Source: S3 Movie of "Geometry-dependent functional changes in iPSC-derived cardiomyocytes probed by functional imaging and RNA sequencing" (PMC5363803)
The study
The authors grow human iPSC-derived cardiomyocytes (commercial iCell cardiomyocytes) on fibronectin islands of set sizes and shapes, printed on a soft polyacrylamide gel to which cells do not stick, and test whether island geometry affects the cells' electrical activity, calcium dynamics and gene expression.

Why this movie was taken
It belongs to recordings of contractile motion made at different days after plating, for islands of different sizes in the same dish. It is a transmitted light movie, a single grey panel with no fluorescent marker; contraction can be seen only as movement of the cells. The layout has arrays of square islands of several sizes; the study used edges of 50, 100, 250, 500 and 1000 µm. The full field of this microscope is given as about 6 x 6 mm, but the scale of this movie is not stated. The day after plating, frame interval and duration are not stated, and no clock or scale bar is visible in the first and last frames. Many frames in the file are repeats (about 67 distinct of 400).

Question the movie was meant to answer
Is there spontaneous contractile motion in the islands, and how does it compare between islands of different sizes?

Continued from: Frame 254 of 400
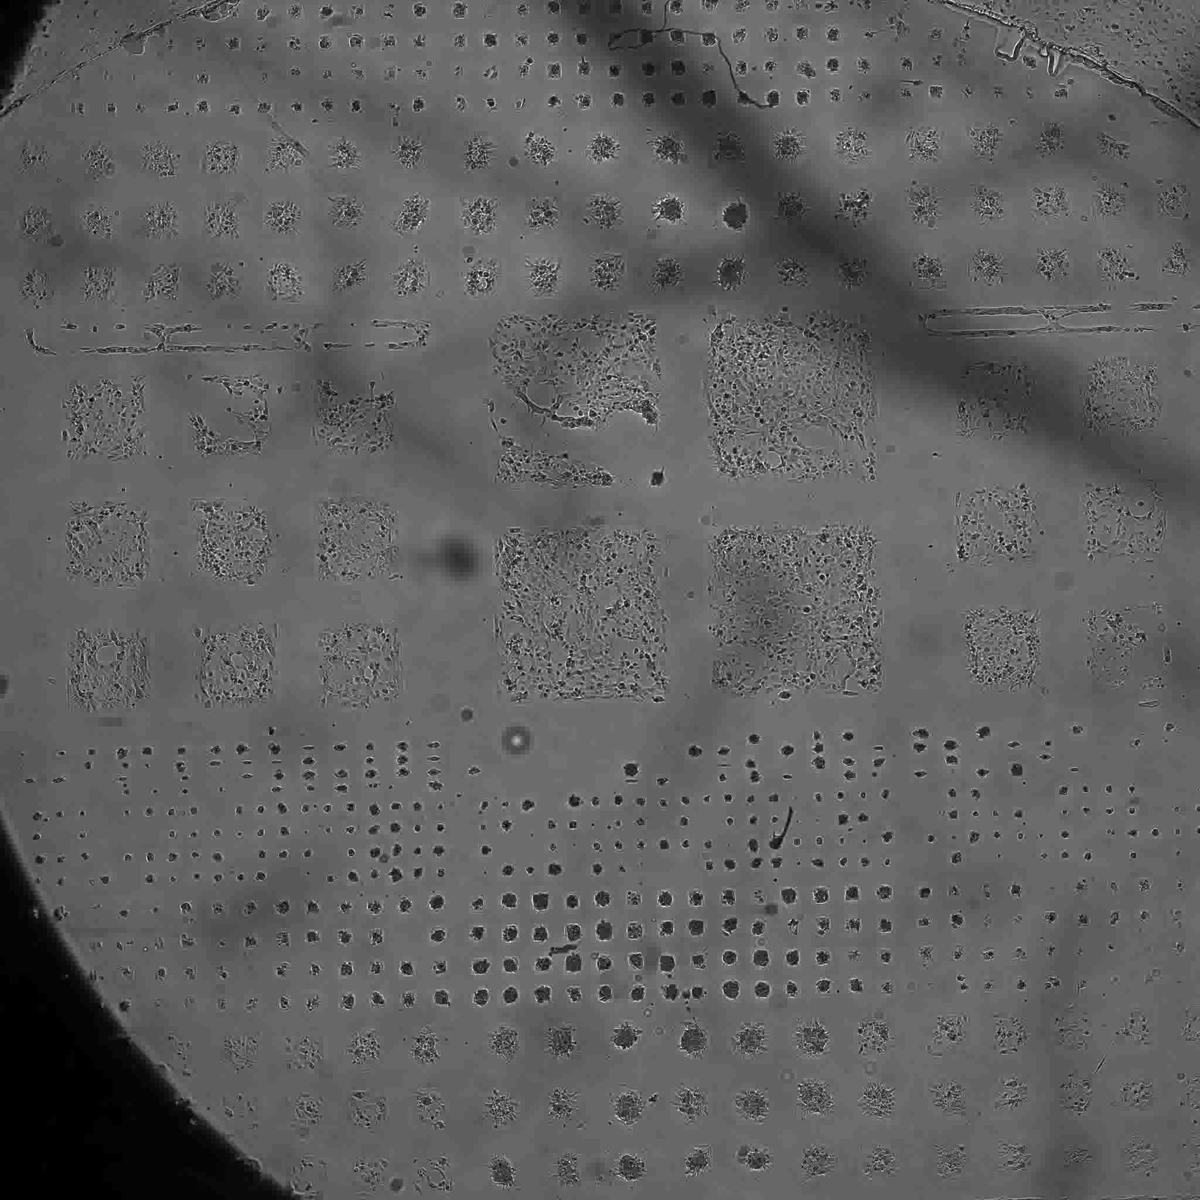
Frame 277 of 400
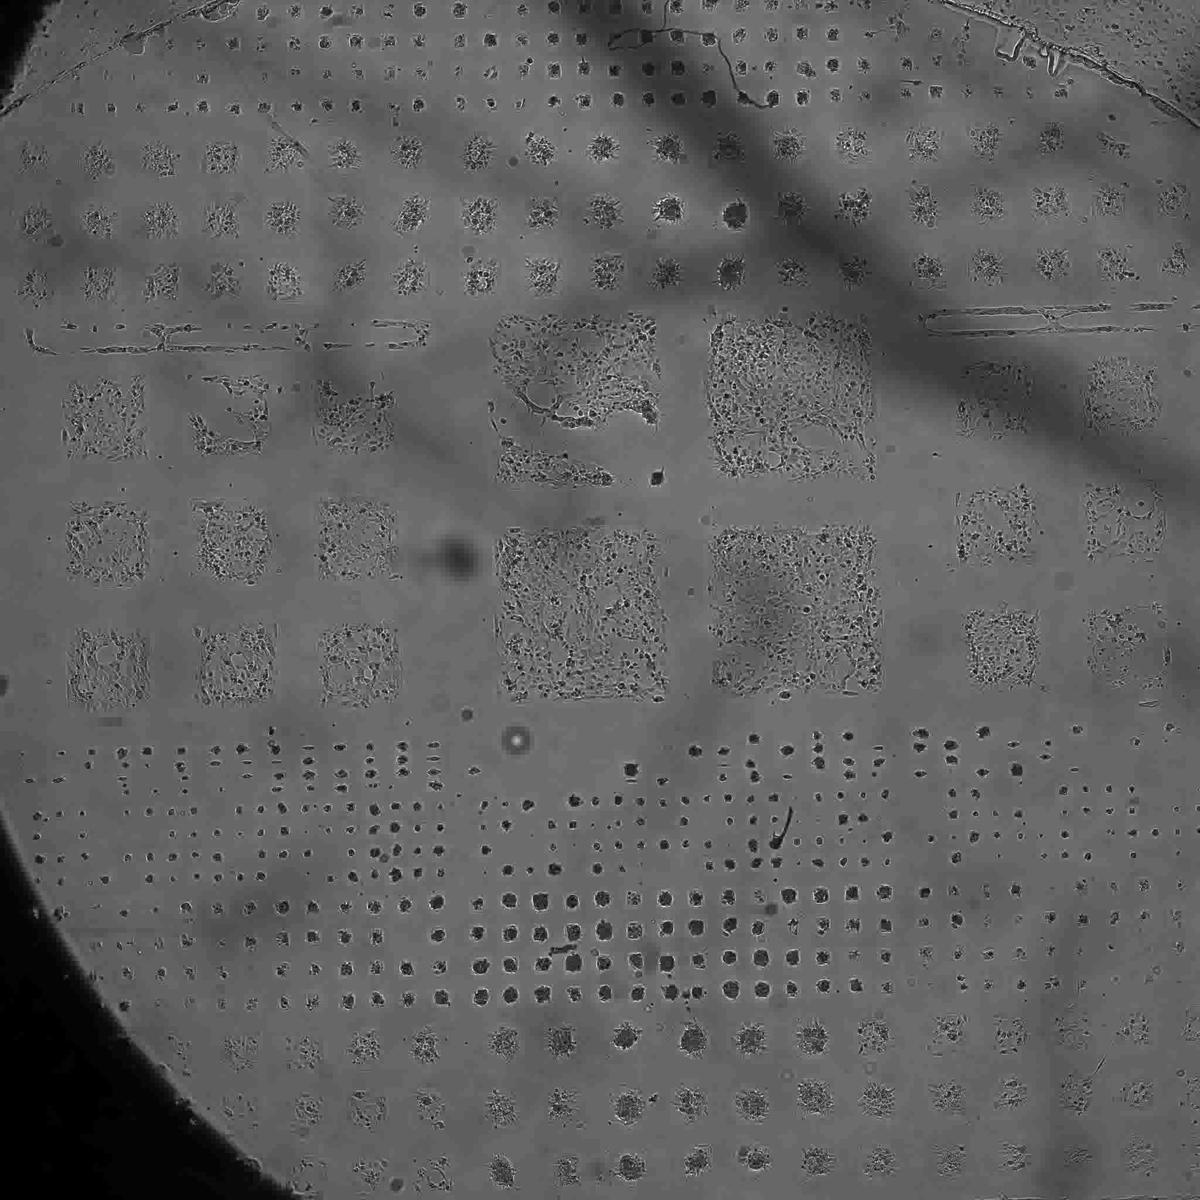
Several larger sheets contract close together: two 500 µm sheets near frame 260, then three more and a 1000 µm sheet between about frames 270 and 275. They sit in different parts of the array, and their other beats do not coincide, so this is probably chance overlap of separate rhythms and not a signal passing between islands. The 1000 µm sheet last contracted near frame 174, so its interval of about 97 frames is close to its earlier one, a steady rhythm.

About 30 of the 78 measured 250 µm heaps begin a beat here, and the fringed ones draw in their edges before sliding back to the same place. The return to the same outline shows that beating is not dragging cells off the fibronectin over a few cycles. It says nothing about slower remodelling: clump compaction and sheet retraction usually take hours, through actomyosin pulling and adhesion turnover, whereas a recording of a few beats is probably short.

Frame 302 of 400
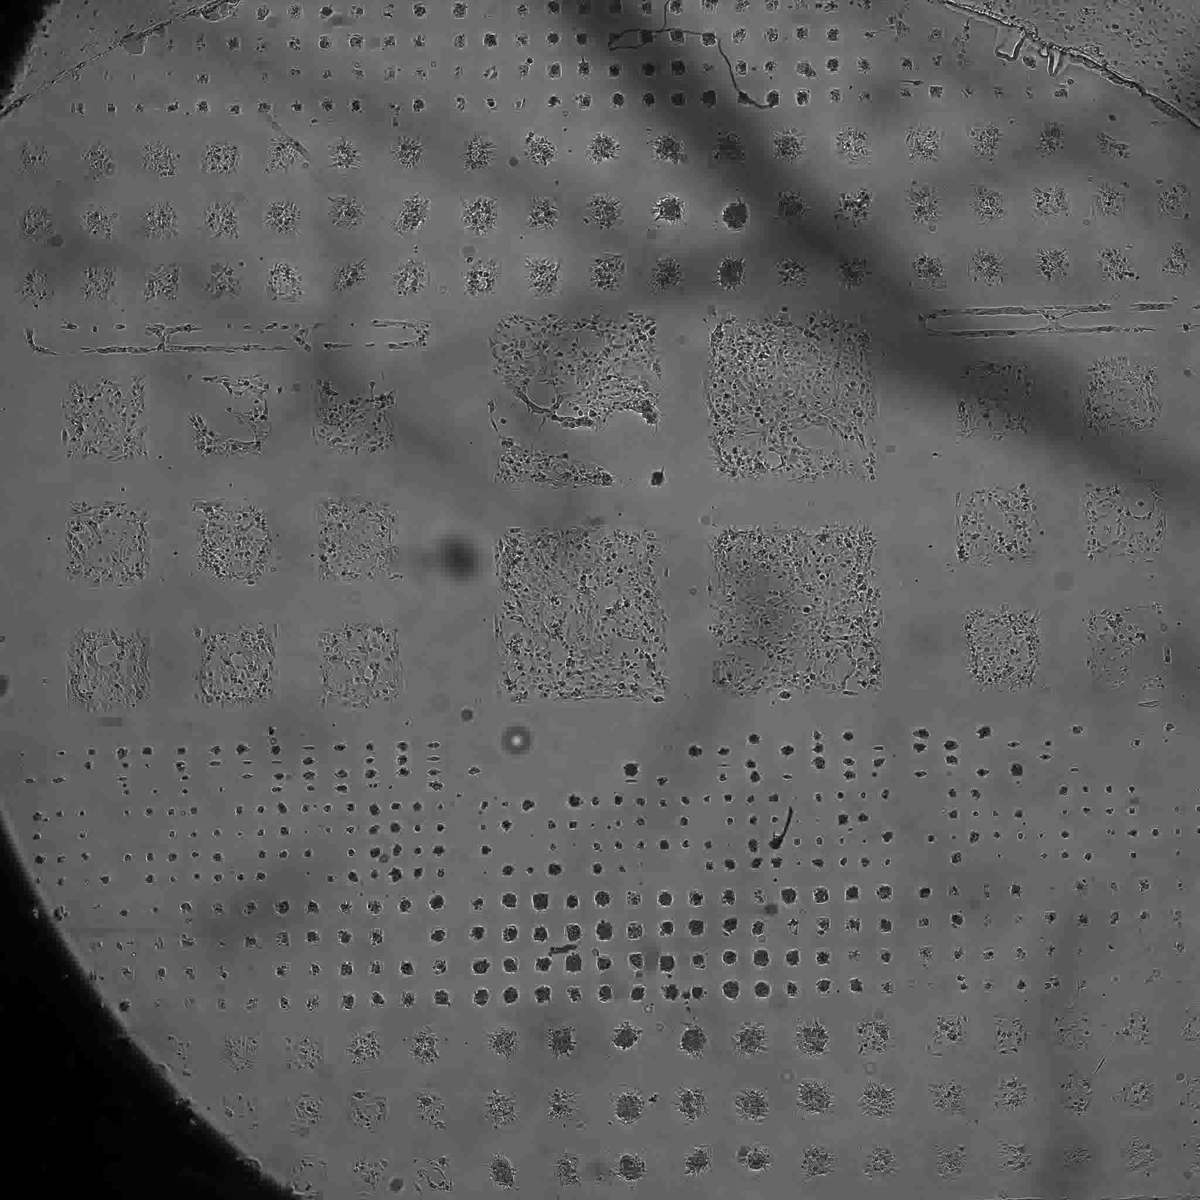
The 500 µm sheets that contracted together relax at slightly different times around frames 285 to 288, and two others contract near 284. In these sheets the outer cells slide inward by about 3 to 4 µm while the centre hardly moves, so the tissue shortens along its edge far more than as a whole. Averaged across the island the shortening is around half a percent, compared with roughly 2% in the 250 µm heaps and less than 0.2% in the 1000 µm sheets.

The distance moved is therefore similar on all three sizes, but the fraction is not. Fibronectin anchorage and opposing pull from neighbours would hold the interior of a large sheet almost still, whereas a heap has little interior to hold. The figures are rough and probably low, since image compression hides fine motion.

The rounded opening in one 500 µm sheet stays unchanged because that sheet is between beats. One 1000 µm sheet contracts near frame 288 as its neighbour relaxes.

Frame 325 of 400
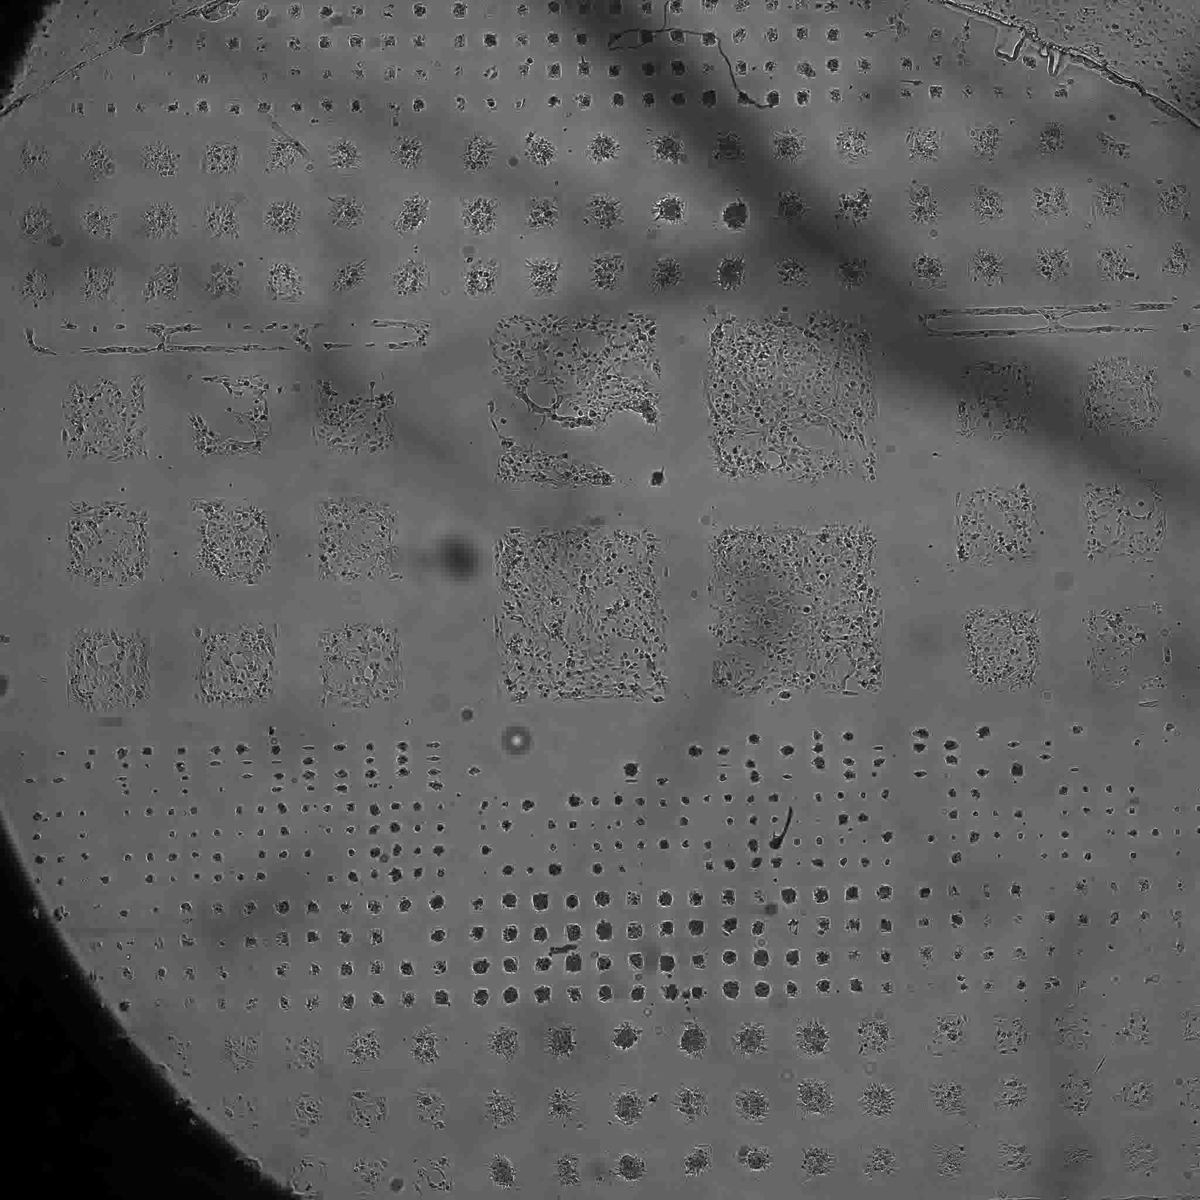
The torn sheet contracts again near frame 315, about 88 frames after its previous beat, and two or three 500 µm sheets follow at other times. About 31 of the 78 measured 250 µm heaps begin a beat.

These heaps vary widely in rhythm as well as cell cover. Many repeat every 35 to 45 frames, others every 70 to 100. In other work, iPSC-derived cardiomyocytes pace themselves partly because their stabilising potassium current is weak (PMC6990378), and a model based on coupled pairs finds that a group follows its steadiest cell and not its fastest, with rhythm becoming more regular as cell number rises (PMC5684290). More cells could therefore bring a different pacemaker or simply more electrical load. Among the heaps, however, the darker, more packed islands do not beat clearly faster or slower than the sparser ones, so packing at one size does not obviously set the rate. Darkness is only a crude stand-in for cell number.

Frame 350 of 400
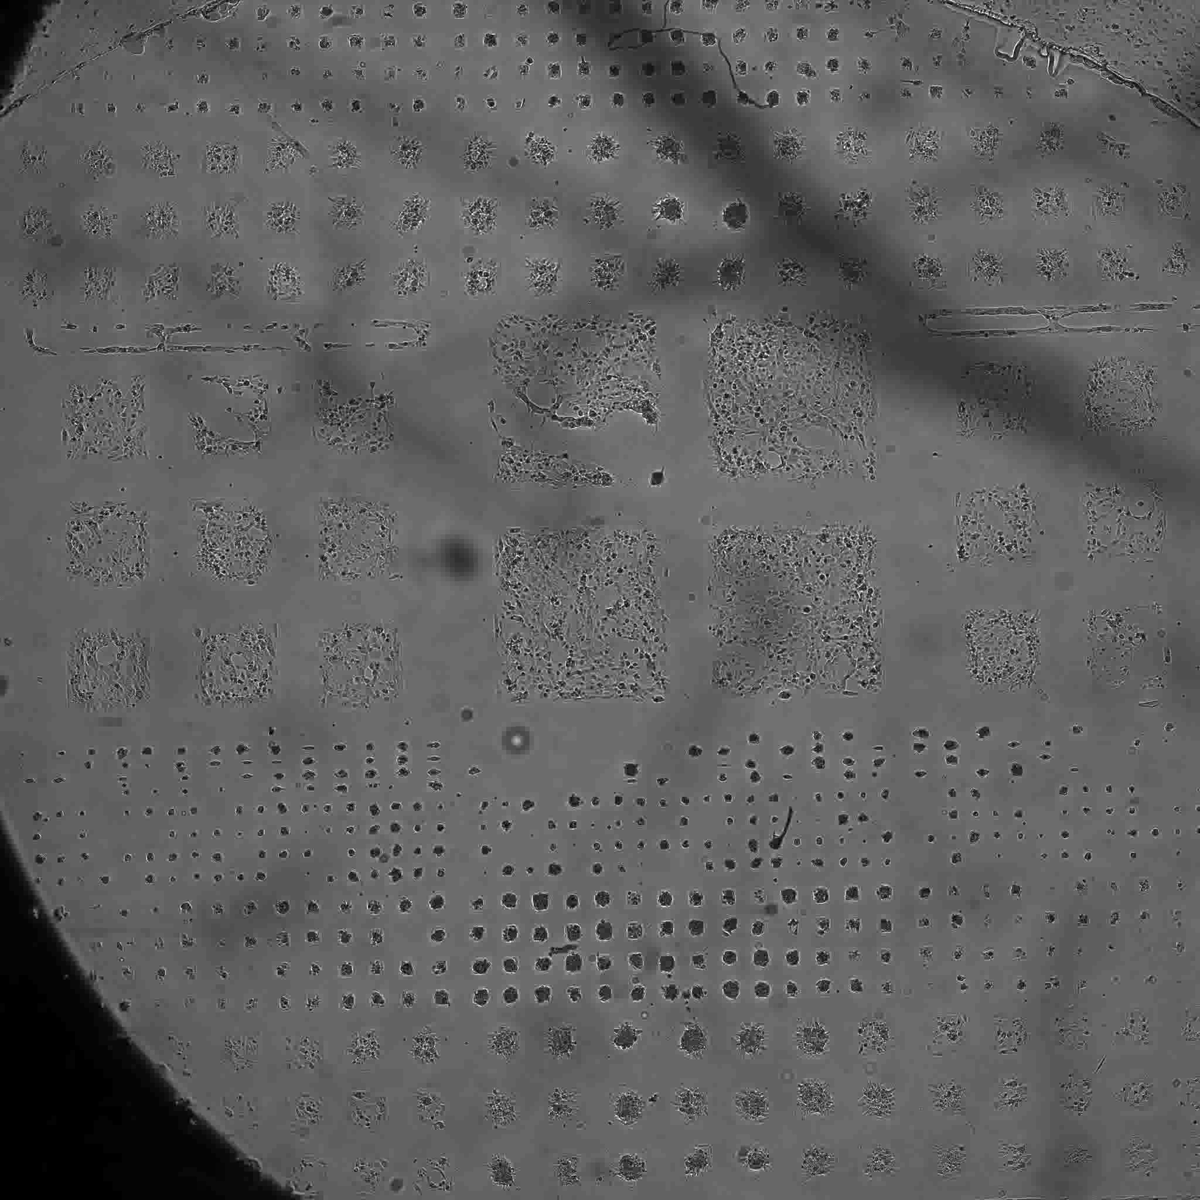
A 1000 µm sheet contracts near frame 327 just as the torn sheet relaxes, and several 500 µm sheets beat. In the one with the rounded opening, cells around the hole are drawn inward near frame 328, so the opening is slightly squeezed. The tissue around the hole evidently shortens as a ring and outweighs any outward pull from the sheet.

The mid-sized island with cells along its margins around a nearly empty centre also contracts, near frame 338. Its arms shift inward by a micrometre or so, with almost no tissue between them to resist. Excitation there must follow the arms through gap junctions, and could fail where a few cells in a narrow bridge must drive a wider group, yet it reaches more than one arm. Its beats come about 100 frames apart, within the range of the fuller 500 µm sheets, so losing much of its tissue has not made it beat like a small island. About 30 of the 78 measured 250 µm heaps also begin a beat.

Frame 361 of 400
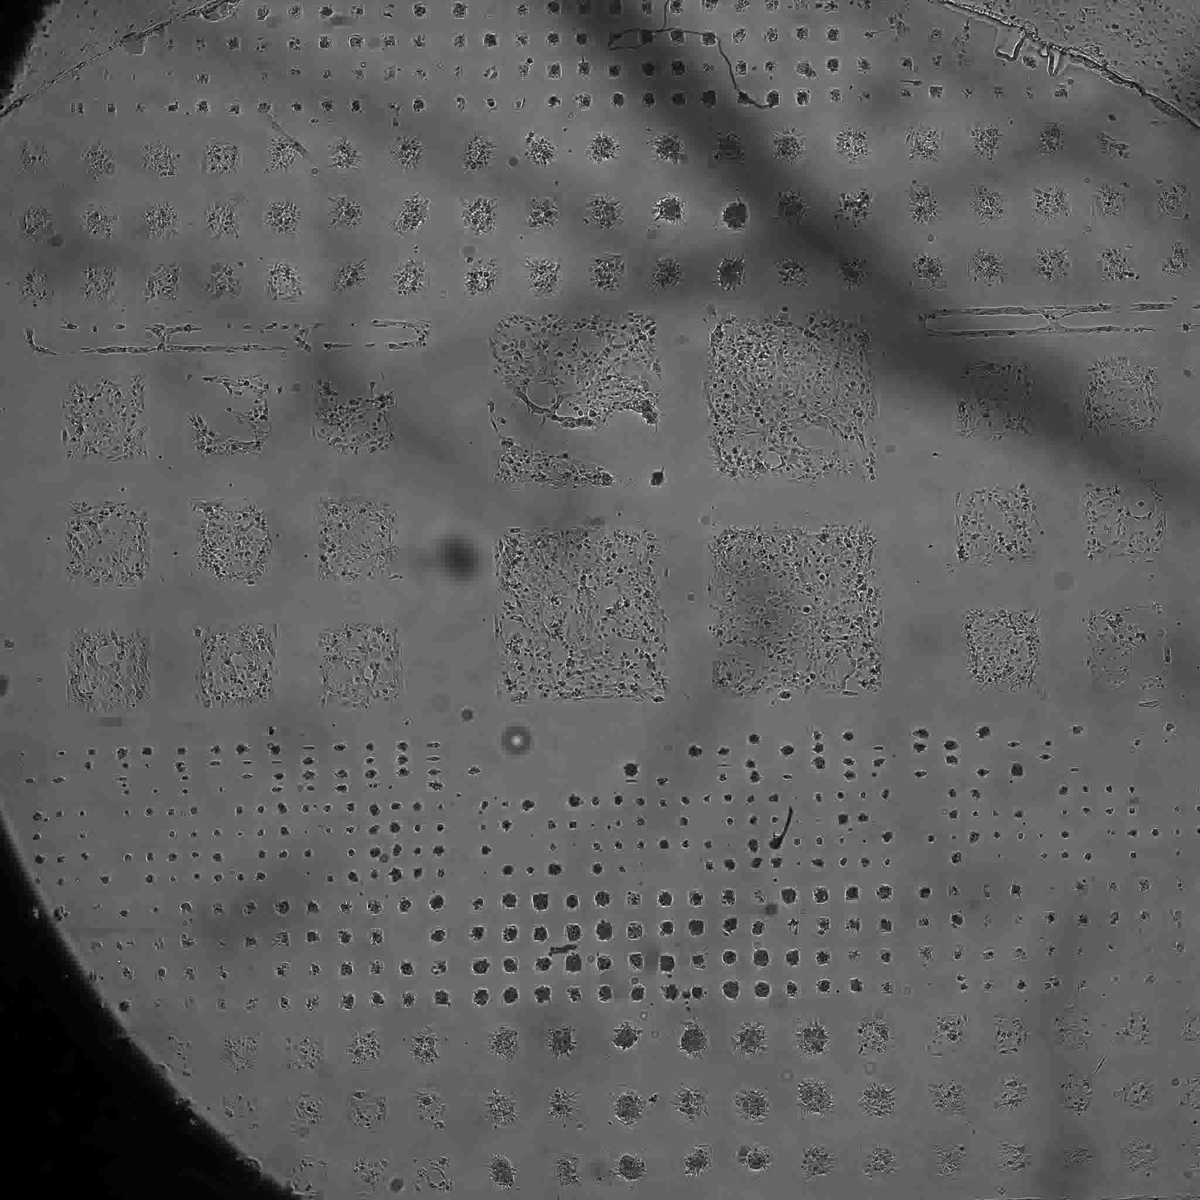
A 500 µm sheet contracts near frame 351 and a second is held shortened through frame 361, while the island with the empty centre relaxes. None of the 1000 µm sheets moves, which fits their long pause between beats. About 15 of the 78 measured 250 µm heaps begin a beat in this short interval, so again it is the smaller tissue that is most often active.

Among the smallest islands, cells drawn into thin bars lie beside rounder clumps, so shape varies there as well as size. In other work, cardiomyocytes on elongated fibronectin patterns align their myofibrils along the long axis, where sarcomeres shortening in series add up their displacement. A beat should therefore pull in the tips of a bar, whereas a rounded clump with less ordered myofibrils would shorten in several directions. No tip movement can be separated from compression flicker, and a twitch in so short a tissue would be less than this view resolves. Shape therefore cannot be related to beating.

